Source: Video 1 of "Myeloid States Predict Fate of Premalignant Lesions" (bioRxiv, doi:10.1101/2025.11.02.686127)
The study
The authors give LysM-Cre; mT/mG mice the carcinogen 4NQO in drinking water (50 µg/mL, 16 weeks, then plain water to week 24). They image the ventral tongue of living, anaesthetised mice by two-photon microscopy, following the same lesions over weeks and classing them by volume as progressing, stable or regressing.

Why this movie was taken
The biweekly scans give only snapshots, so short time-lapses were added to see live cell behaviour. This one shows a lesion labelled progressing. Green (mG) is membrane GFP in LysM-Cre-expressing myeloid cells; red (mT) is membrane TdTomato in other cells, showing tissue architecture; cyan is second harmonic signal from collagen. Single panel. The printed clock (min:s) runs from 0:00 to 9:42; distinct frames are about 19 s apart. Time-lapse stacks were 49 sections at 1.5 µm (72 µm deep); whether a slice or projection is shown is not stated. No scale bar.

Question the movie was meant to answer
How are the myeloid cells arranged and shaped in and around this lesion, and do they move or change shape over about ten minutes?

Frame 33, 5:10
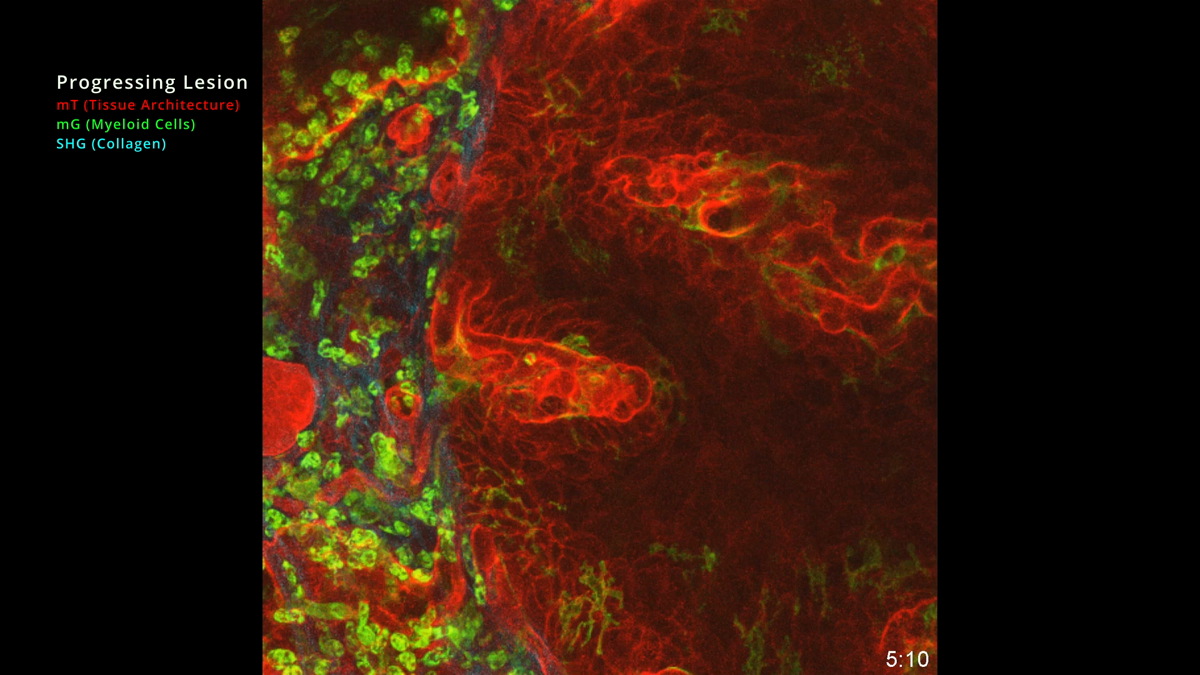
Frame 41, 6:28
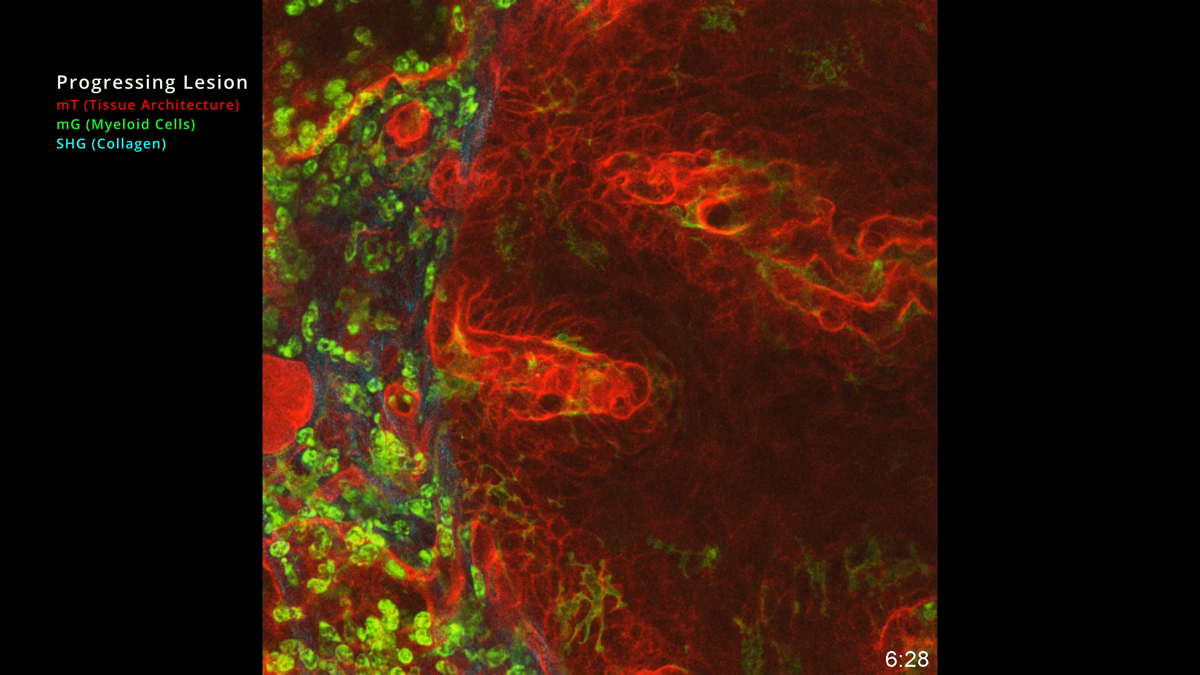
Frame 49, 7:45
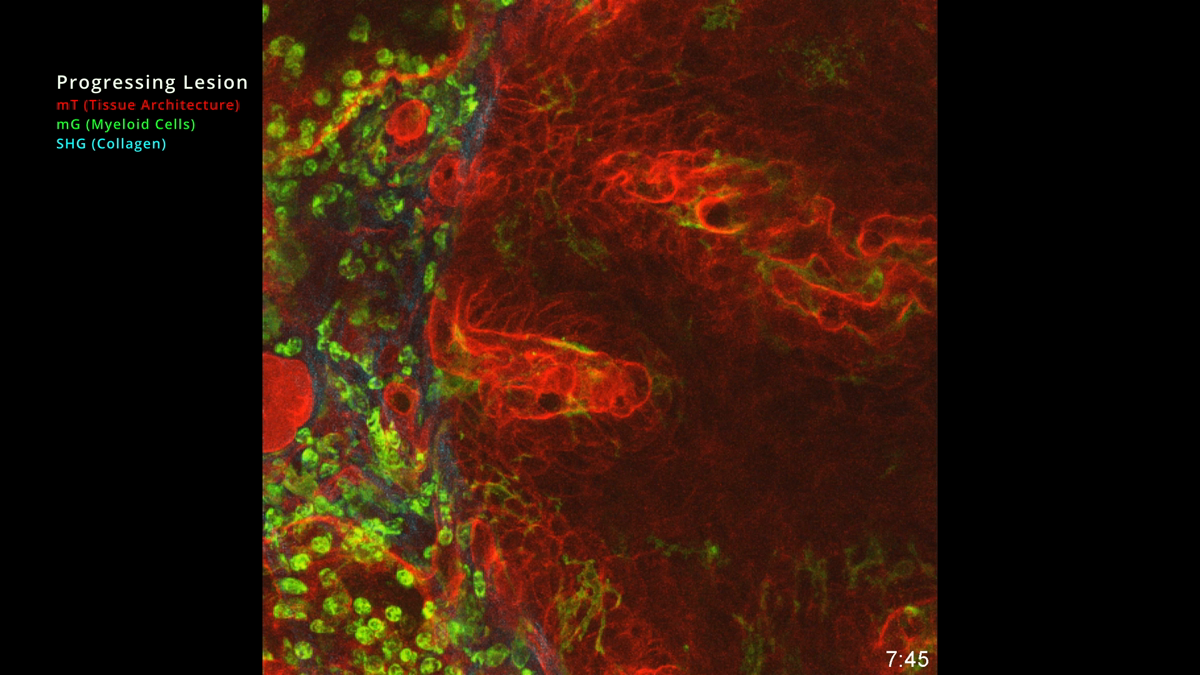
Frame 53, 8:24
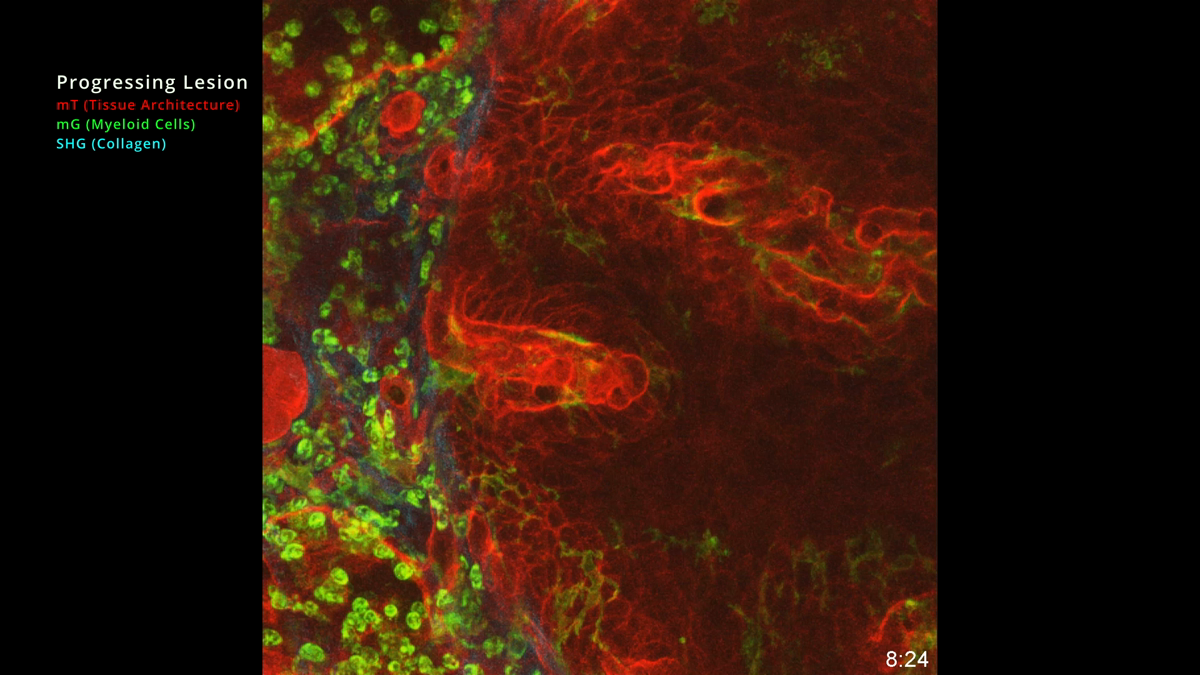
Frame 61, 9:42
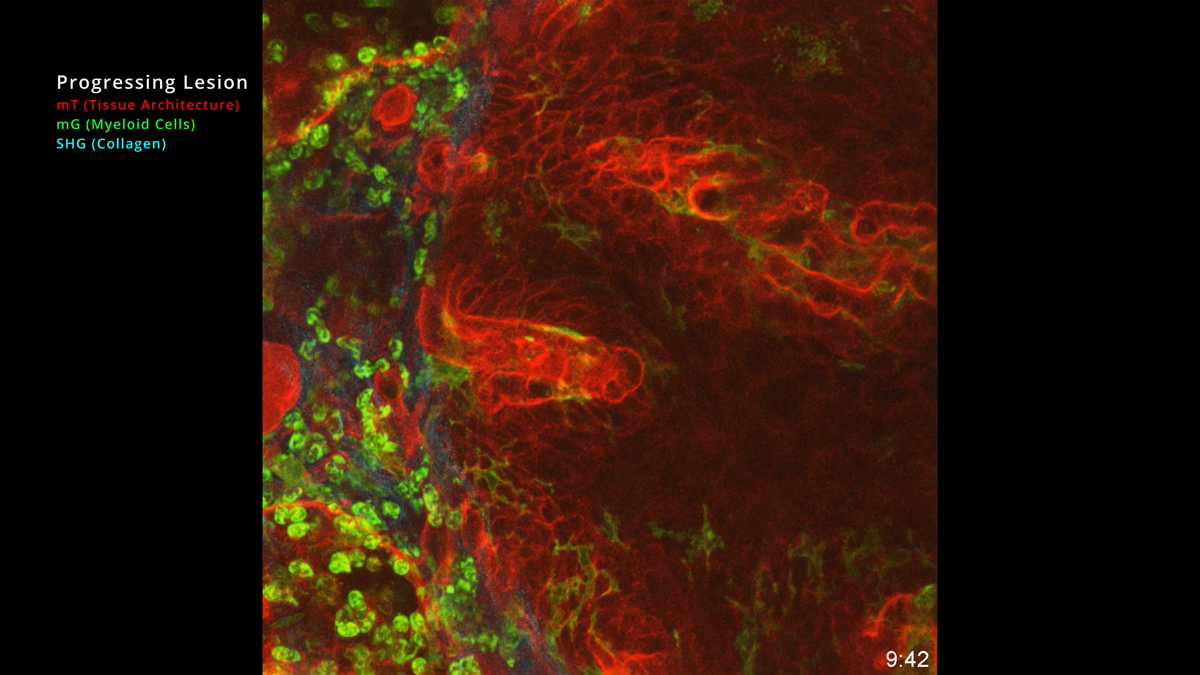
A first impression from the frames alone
Leukocytes leave several probable vessels within about a minute of each other. Seen: both GFP cells held on the ring wall are present at 6:28 and gone at 6:47. The small cell in the nearer core is gone by 7:07. Over the same interval the packed channel thins, and the lower compartment goes from smeared profiles to separate rounded cells. Release at separate sites so close in time suggests a shared change in perfusion, such as an upstream arteriole reopening or a pressure pulse, more than independent detachment. This is inference: flow is not labelled, and the link between these events is not made in the notes. A small focus step could mimic it, but the ring wall and nearby epithelium stay sharp at 6:47.

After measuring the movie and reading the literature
Two vessels lose cells together, perhaps by chance
White blood cells disappeared from two of four vessel-like sites within about 40 seconds in one mouse tongue lesion, but the cell losses were not more clustered than chance, the tissue shifted at the same moment, and whether blood flow changed cannot be told.

The claim is that leukocytes left four vessel sites together at 6:28-7:26, pointing to a shared change in blood supply. The tests that would decide this, flow, arteriole diameter, adjacent sections and other lesions, cannot be run here. The test that can be run, whether losses cluster in time, came out against it.

Departures are seen at 2 of 4 sites. Two GFP cells sit in a TdTomato-walled ring until 6:28 and are gone at 6:47. A small cell in the near projecting core stays from 4:51 to 6:47 and is gone at 7:07; green cells had flashed at that spot at 2:16, 2:54 and 3:33. The channel keeps its green width until 7:26 and narrows at 7:45. The lower compartment gains green signal and has 13 losses against 18 gains in the window, although losses do rise at 7:07-7:26.

Losses of settled cells are not unusually clustered: P=0.90 over six regions and P=0.33 for the four named sites after local registration. For ring plus core alone, P is 0.009 at the chosen window but 0.23 for any window.

One result goes the other way. Brief, single-frame green events at the four named sites peak in this window (P=0.017 for any window), while non-vascular controls show almost none. The effect is absent once the upper-left compartment is included, where such events fall. Sites and window were picked after the event, so this is a hint of a local change in cell traffic, not proof.

The tissue also moved. The field jumps about 2 px at 6:08 and 6:47. Fixed detail drops at 6:47 and is back by 7:07, ring wall included, while the cells stay missing. A lasting focus change is therefore unlikely, but movement could have dislodged cells.

I commit to ordinary independent departures (about 55%), with movement (20%) and a shared perfusion change (20%) as rivals. Seen: three cells vanish from two sites. Untested: cause, flow, and the identity of vessels and cells. The claim covers one lesion.

The source paper does not discuss this; it uses the movie to show scattered infiltrates, and the five main figures viewed contain no time-lapse data. The proposed mechanism is already described in brain, where stalls become rarer around spontaneous arteriole dilations. Video 2 has no comparable vessel.

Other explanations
(1) Tissue movement moved or dislodged cells, about 20%. For: field jumps at 6:08 and 6:47 flank the losses, transient loss of detail at 6:47, the same step raises turnover in far core and epithelial dendritic cells (z 2.6 each). Against a lasting focus change: static tissue and ring wall match by 7:07 and cells stay absent. Against motion making the transients: controls show 1, though those cells are slow or dim.
(2) Shared perfusion change (first reader), about 20%. For: transients at the four named sites peak in the window; ring dark area rises 112 to 187 px at 6:47 and stays high, though losing cells enlarges it by itself. Against: no clustering of losses, lower compartment gains cells, channel thins late, upper-left compartment transients fall, smears before the event show the lower compartment was not still.
(3) Ring cells crawled or crossed the wall out of plane, about 5%. They stayed minutes on the wall, but both went within one 19 s step.

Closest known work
Nearest: PMC10495839 (opened): two-photon imaging of mouse cortex; capillary stall prevalence falls around large spontaneous arteriole dilations (65 dilations, 9 regions), the mechanism proposed here. Same: a shared flow rise clearing stalled vessels. Differs: brain, measured arteriole, many events. Left as new would be only the tongue lesion, and that is not shown.
PMC6071013 (opened): neutrophils adhere, roll and rarely crawl in mouse tumour venules; vessels and cells labelled; no synchronous release in the passages read.
PMC8395146 (opened): leukocytes plug capillaries, infrequently, after subarachnoid haemorrhage.
PMC11537984, PMC8962364 (abstract openings only): pericytes and leukocyte stalling in brain.
Seven searches found no report in oral lesions.

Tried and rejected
Lasting focus step: rejected by recovery of detail by 7:07, including the ring wall. Bleaching or display scaling: means decline smoothly. Duplicate frames: removed. Turnover peak at 6:28-6:47 (ring z 2.8, near core z 4.0): not used alone, since far core and epithelial dendritic cells rise too. My first report said transients show no general rise; local registration and a permutation test show they do peak at the four named sites, so I withdraw that and lower my confidence. Counts are threshold based and undercount fast cells; P values on chosen sites are optimistic. Video 2 losses (0-4 per step) are not a vessel control.

